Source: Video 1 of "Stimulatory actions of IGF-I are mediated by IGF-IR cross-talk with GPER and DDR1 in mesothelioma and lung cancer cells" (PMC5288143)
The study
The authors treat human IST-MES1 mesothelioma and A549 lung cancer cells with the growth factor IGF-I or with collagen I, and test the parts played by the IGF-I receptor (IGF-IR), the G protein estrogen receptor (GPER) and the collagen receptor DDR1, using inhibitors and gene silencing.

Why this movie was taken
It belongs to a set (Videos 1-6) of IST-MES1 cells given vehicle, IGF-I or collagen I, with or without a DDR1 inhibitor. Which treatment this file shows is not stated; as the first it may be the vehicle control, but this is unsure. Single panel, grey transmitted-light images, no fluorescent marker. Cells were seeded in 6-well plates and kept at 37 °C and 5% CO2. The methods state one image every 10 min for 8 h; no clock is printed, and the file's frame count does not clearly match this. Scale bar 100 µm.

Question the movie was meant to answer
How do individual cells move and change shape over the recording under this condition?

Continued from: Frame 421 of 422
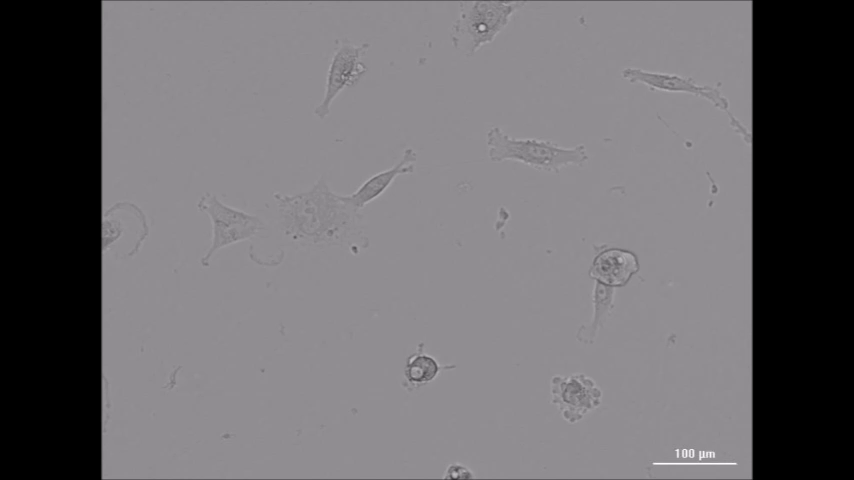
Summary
These mesothelioma cells, given vehicle only, move when actin-driven protrusion, substrate adhesion and myosin contraction are coordinated. Here they were often uncoupled. Times are frame numbers, because the real interval is uncertain: the film holds about 149 distinct images, more than 8 h at 10 min would give.

Weakly spread cells blebbed or pushed out lobes throughout, probably from cortical contraction without traction. The thick cell blebbed at changing sites from about frame 75 to 421, drifting only about 15–30 µm. Images minutes apart probably sample successive blebs, which in other cells last 1–2 min (PMC4632591). Spread cells stayed attached, then released some adhesions abruptly. The upper spindle lost its overlapping process by 127 and later respread at both ends. Its partner contracted, kept a thin strand, collapsed at 278 and respread by 324. Slow spreading also occurred: the thick cell's flat partner extended a lamellar foot by nearly 40 µm, and the image-edge cell's margin advanced nearly 20 µm and widened into a fan. Stage drift explains part of that edge cell's reappearance.

Three weakly attached cells disappeared without visible daughters (by 144, 326 and 405). I saw no convincing division.

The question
Under vehicle, individual cells remodel constantly, but most bodies end within about 10–40 µm of their start relative to fixed debris. Frames 61, 166 and 421 show this for the thick cell, ruffled cell and upper spindle. The partner spindle is the exception: its body ends nearly 120 µm nearer the flat cell. About 35 µm came with contraction (127–142), 40 µm by slow creep while tethered (166–276) and 20 µm in the final recoil (278), with no broad new front. Compact cells alternate between round and lobed shapes, while spindles shorten and respread. In the paper's collagen I and IGF-I films, denser fields of cells rearrange much more, with cells changing neighbours; the vehicle-plus-DDR1-inhibitor field, like this one, moves little. One field each, at different densities, cannot by itself prove that IGF-I, collagen I or DDR1 causes the difference.

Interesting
1. The partner spindle moved toward its flat neighbour as its opposite attachments failed (127–324). Its strand was strongest near 197, then thinned steadily before snapping, leaving a faint thread. The flat cell may act as a mechanical anchor. The displacement is clear; the mechanism is moderately likely. Traction force microscopy, laser cutting of the strand and myosin inhibition would test it.

2. The thick cell blebbed over its flat partner with little travel (91–421), and clear bodies appeared inside it, while the partner grew a foot away from it and its nucleus moved about 20 µm the same way. The thick cell may lack usable adhesion, or be stressed or dying; the partner may be crawling out from under it. Persistent blebbing and the foot's growth are certain, their causes are not. Membrane and actin reporters, annexin V with a viability dye, and confined or more adhesive substrates would separate these possibilities.

3. The small pair became one round body with residual processes and a round clear inclusion (166, 324, 421). One cell could have been engulfed, lost or hidden by overlap, or the two could have fused. Confidence in engulfment is low. Differently labelled cells, 3D imaging, a lysosomal marker and ROCK inhibition would test it.

